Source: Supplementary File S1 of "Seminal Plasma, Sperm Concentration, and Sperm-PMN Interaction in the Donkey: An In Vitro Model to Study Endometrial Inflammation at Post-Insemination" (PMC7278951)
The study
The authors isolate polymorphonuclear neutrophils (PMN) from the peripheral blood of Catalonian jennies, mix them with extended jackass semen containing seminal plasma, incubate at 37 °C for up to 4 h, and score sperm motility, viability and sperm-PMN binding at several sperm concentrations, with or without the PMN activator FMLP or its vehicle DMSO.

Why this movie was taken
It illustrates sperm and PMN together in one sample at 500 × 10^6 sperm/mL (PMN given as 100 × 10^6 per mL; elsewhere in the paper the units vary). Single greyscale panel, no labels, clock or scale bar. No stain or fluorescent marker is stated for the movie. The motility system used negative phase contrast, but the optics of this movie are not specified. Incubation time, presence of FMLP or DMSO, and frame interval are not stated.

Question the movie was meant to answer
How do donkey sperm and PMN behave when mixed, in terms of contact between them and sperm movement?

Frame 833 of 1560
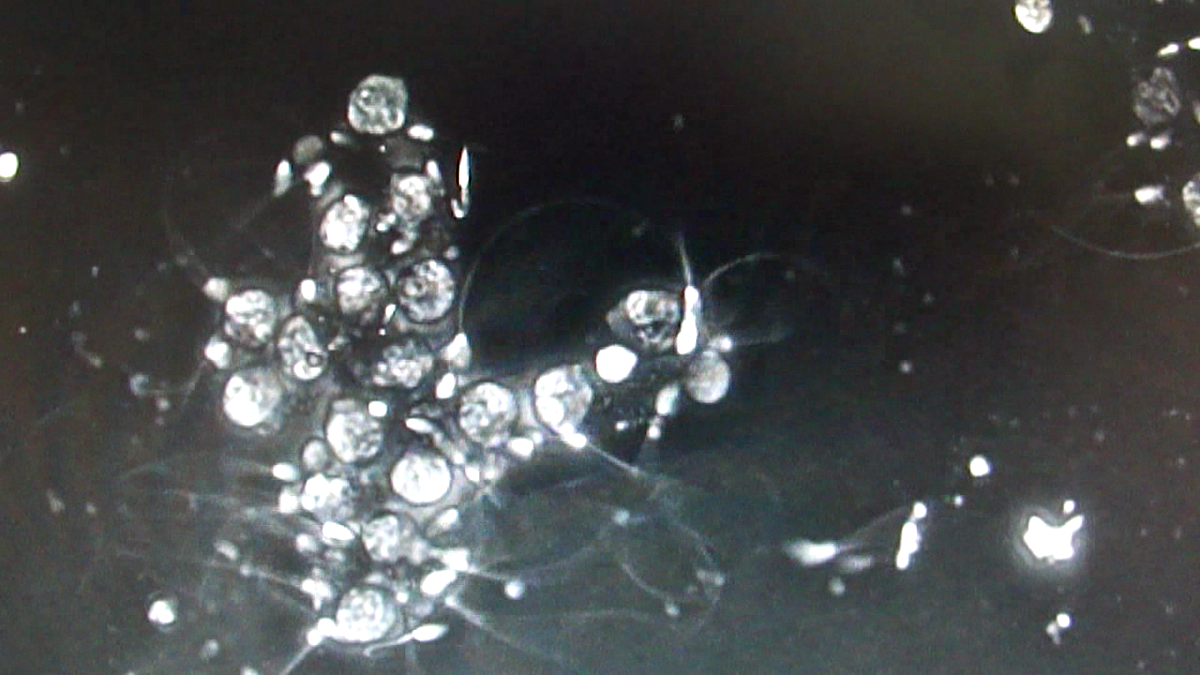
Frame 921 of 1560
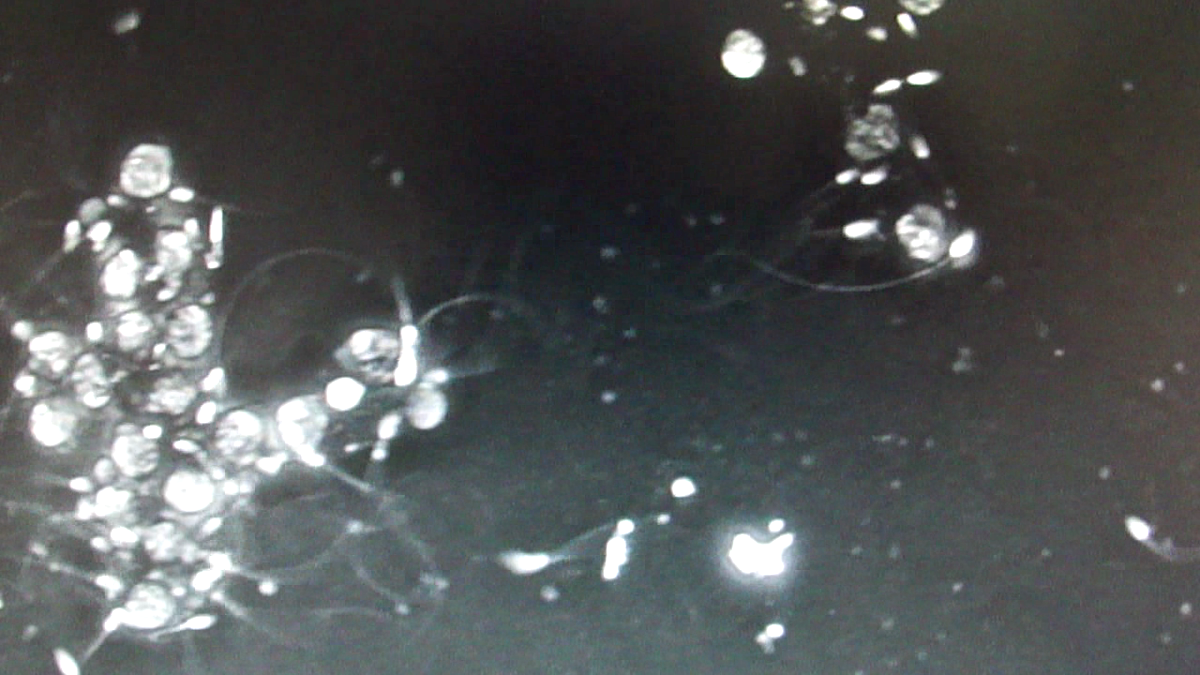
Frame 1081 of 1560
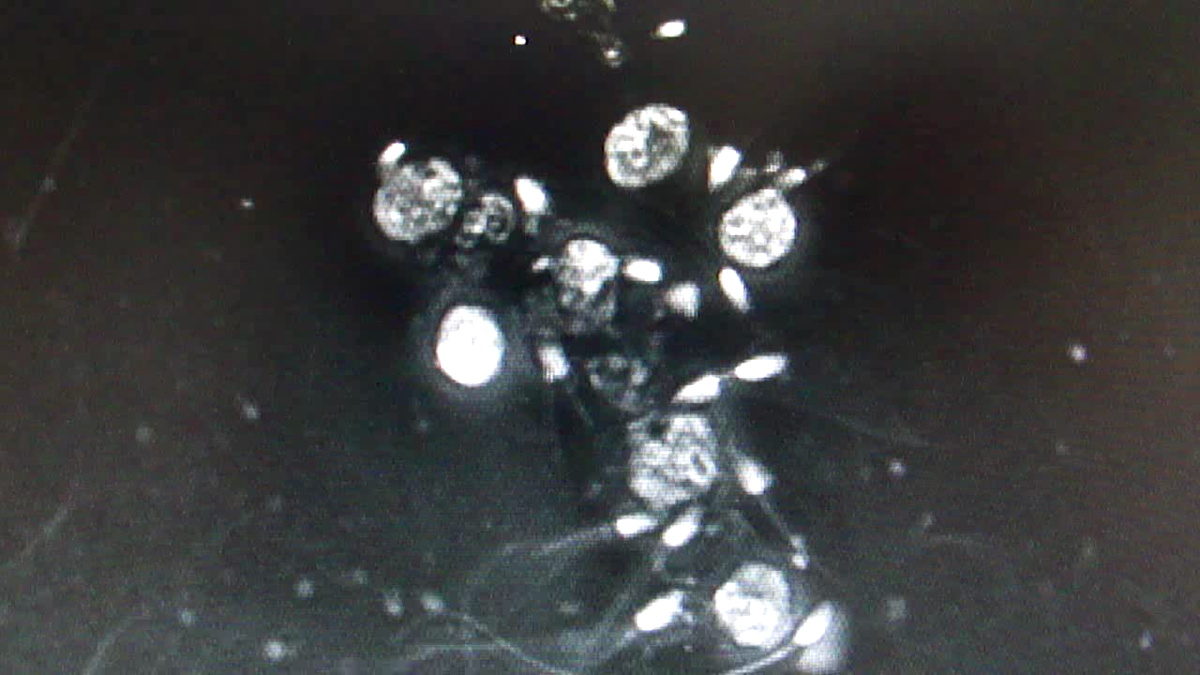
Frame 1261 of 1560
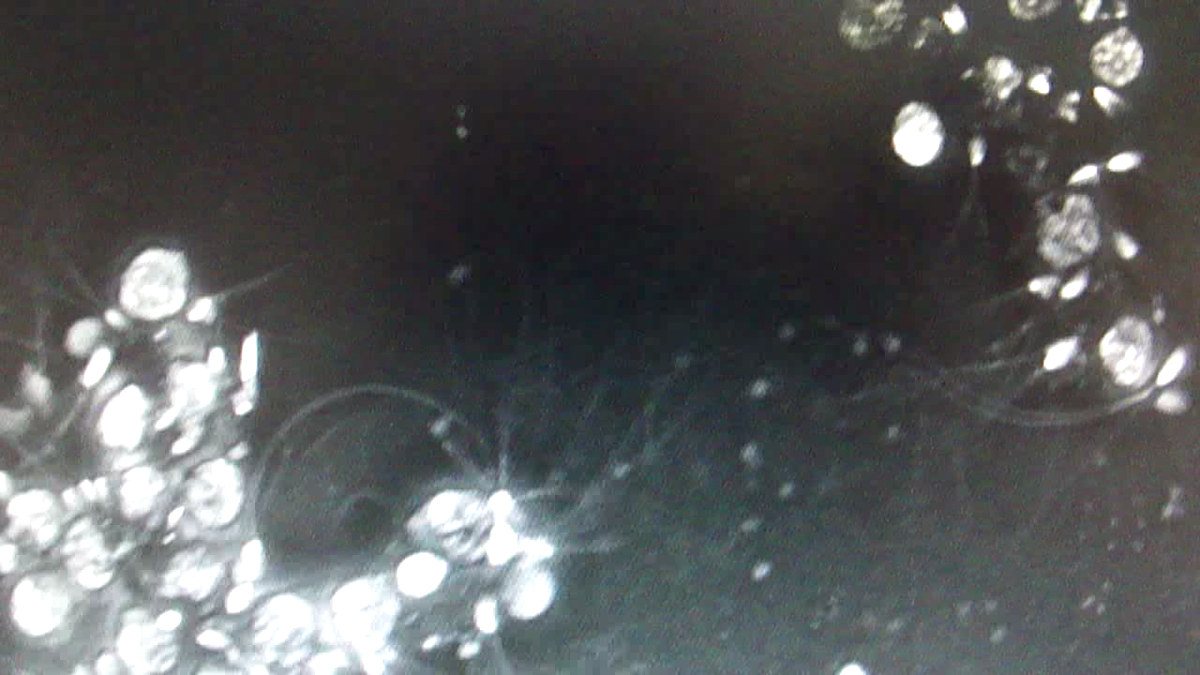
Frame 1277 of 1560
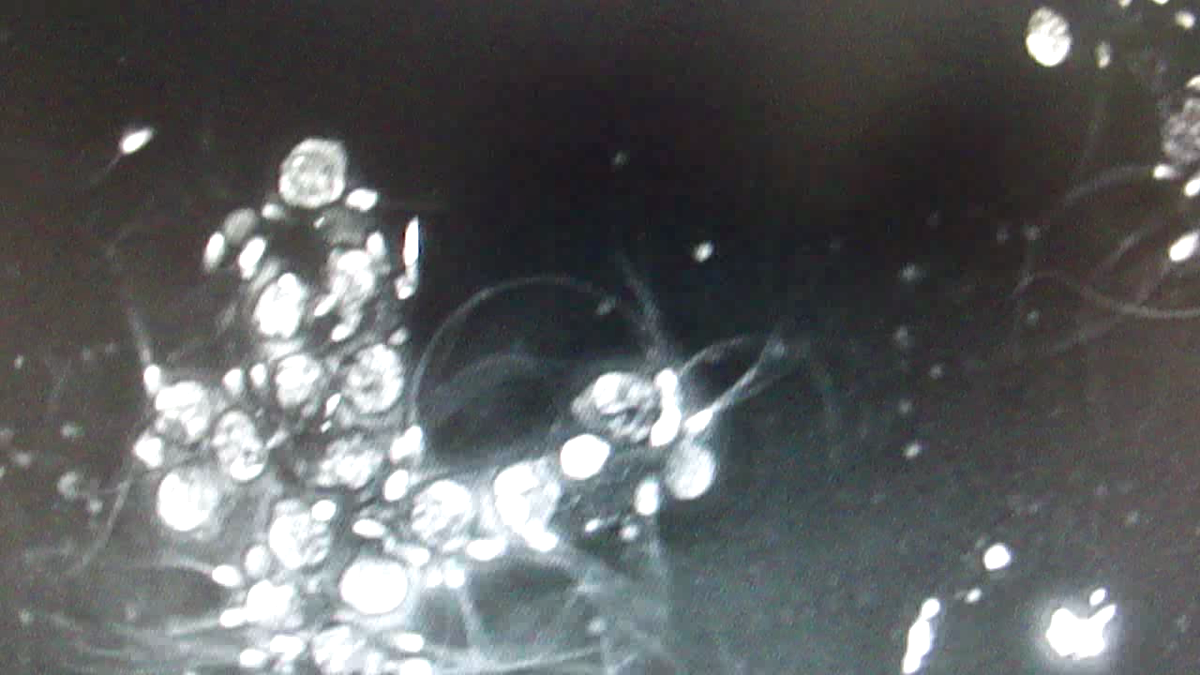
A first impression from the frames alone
A long, nearly still filament arches from a sperm head in the main cluster toward the terminal PMN of the arm, possibly a flagellum held at both ends. Seen: a smooth arch starts beside the head in the inner angle and comes down near the sperm knot at the arm tip (clearest at 833, 890, 1277). It keeps its curve while a fainter inner arc changes beside it. Established: a mammalian flagellum is roughly several PMN diameters long, so the span suits one tail. Inference: a live or recently live tail may be anchored at the head and caught near its tip, bowing like a buckled rod. A sperm could then bridge two parts of the PMN aggregate, a capture mode beyond simple head binding. An immotile tail, a DNA strand, or overlap at another depth would look similar. The replay limits the independent record to about 30 frames.

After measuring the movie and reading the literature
A slack sperm tail arching between clumped cells
In one clump of donkey sperm and white blood cells, a single tail-like filament stays bowed in an arch while its neighbours beat hard, but the film is a short clip replayed and does not show that the filament's far end is held.

What was not shown comes first: nothing in this film proves that the far end of the filament is held. That needs depth, a stain, or a pull, and none is available.

Donkey sperm mixed with neutrophils form clumps in which sperm stick and lash their tails. In one clump, one quiet filament arches from beside a head toward a knot of sperm on a side arm. The first reader suggested a tail anchored at both ends.

The filament is real. After registering the hand-held frames and averaging by phase, it is found in ten of ten sampled phases, at 1.7 to 3.5 times the contrast of the same search inside the arch. But the film replays one clip: the beating tails recur every 30 file frames, and the arch is also in frames 1-300. The long frame range is therefore one short loop seen many times.

It is not quite still. It swings by about a fifth of a neutrophil diameter, with the same phase pattern in three re-filmed stretches, while a nearby speck stays put. This is motion, not an optical ring.

Its length suits one tail. In frame 934 one tail in a second clump is similar, and it too is bowed and slow, with no far attachment evident; its shaft shifts by a like amount (by eye). One comparison cannot set a rule, but it shows that bowing and slowness alone do not need a second anchor.

Evidence on the far end is mixed. In four of ten phases a limb from the arch's shoulder to the knot can be told apart from the beating tail beside it, and its lower end stays near the knot, where the comparison tail's free tip swung more. Against this, a template for a continuous line is clear in only one of ten phases, and several tails sprout from the knot. A test of coupling to the knot was uninformative, as the knot barely moves.

The likeliest reading, at about 70% and inferred, is a weak or dead tail of a head-bound sperm whose tip lies over or near the knot. Capture at both ends is put at 15%, overlapping tails at 9%, and an unstained DNA strand at 6%.

The source paper counts head-bound and tail-bound sperm as separate classes (Figures 4 and 5). All seven figures are bar charts, and no bridge is described in the passages read. Related work shows sperm trapped in neutrophil DNA nets. What could be new is only a both-ends attachment in one filament, and this film does not establish it. Interest is low.

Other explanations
1. Flagellum held at the head and caught at the tip in the knot (first reader), about 15%. For: limb at the knot in 4 of 10 phases; length just enough; lower end stays near the knot. Against: clear continuous limb in 1 of 10 phases by template; several knot tails start at that spot; one focal plane; no pull seen; the comparison tail bows without an evident anchor.
2. Two tails overlapping, the last limb being a knot sperm's or the arch belonging to a neighbour of the left head, about 9%. For: the arch fades near the speck in phases 7, 13, 22; inner arcs share the left base in phase 19. Against: limb and a separate spike are seen together in phases 1, 19, 28, so one knot tail alone does not explain it, though the knot has several.
3. Extracellular DNA strand, about 6%. For: NETs are reported with donkey sperm; no stain here. Against: smooth curve, even thickness, one-tail length.
4. Static optical ring, moire or replay artefact: rejected as the cause, since the arch moves against a fixed speck with a reproducible phase. The replay does inflate its apparent duration.

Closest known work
Nearest: PMC7278951 (source; passages and all figures opened): donkey sperm bound to PMN by head or by tail, most beating. Same system; what is left is only the possibility, in one filament, that one sperm is attached by both ends. PMC13405748 (passages opened): NETs trap donkey sperm, most viable and beating, DNase releases them; no bridging sperm in the matched passages. PMC11172674 (passages opened): NETs entrap dog sperm, stained. PMC8153123 and PMC7696916 (passages opened): donkey sperm-PMN binding, no bridge in the matched passages. PMC8470534 (passage opened): NETosis and ROS in donkey sperm. PMC7463926 (passages opened): bovine head-to-head agglutination with beating flagella, no neutrophils. PMC5680276, PMC8159377, PMC8728166: search openings only, on head-tethered flagella or clamped filaments.

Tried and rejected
Shoulder-to-knot line template: clear only in phase 28; weak or absent in 8 of 10; the phase 13 hit is a beating tail. Coupling of arch length to knot or head position: r between -0.45 and 0.26, n = 10, uninformative since neither moves much. Fixed-length test: the projected arch changed from 253 to 274 px, and arch plus shortest chord from 334 to 360 px; this does not decide, because out-of-plane bending changes projected length. Full-resolution registration timed out; half resolution worked. First ridge tracker jumped off the arch and was dropped. In frames 1300-1400 the right-shoulder radii hit the search limit and were not used. Automatic trace of the second-cluster tail failed at the crop edge, so its shift was read by eye. The left-part trace in phase 1 took a wrong route (414 px) and the phase 13 trace followed the beating tail.

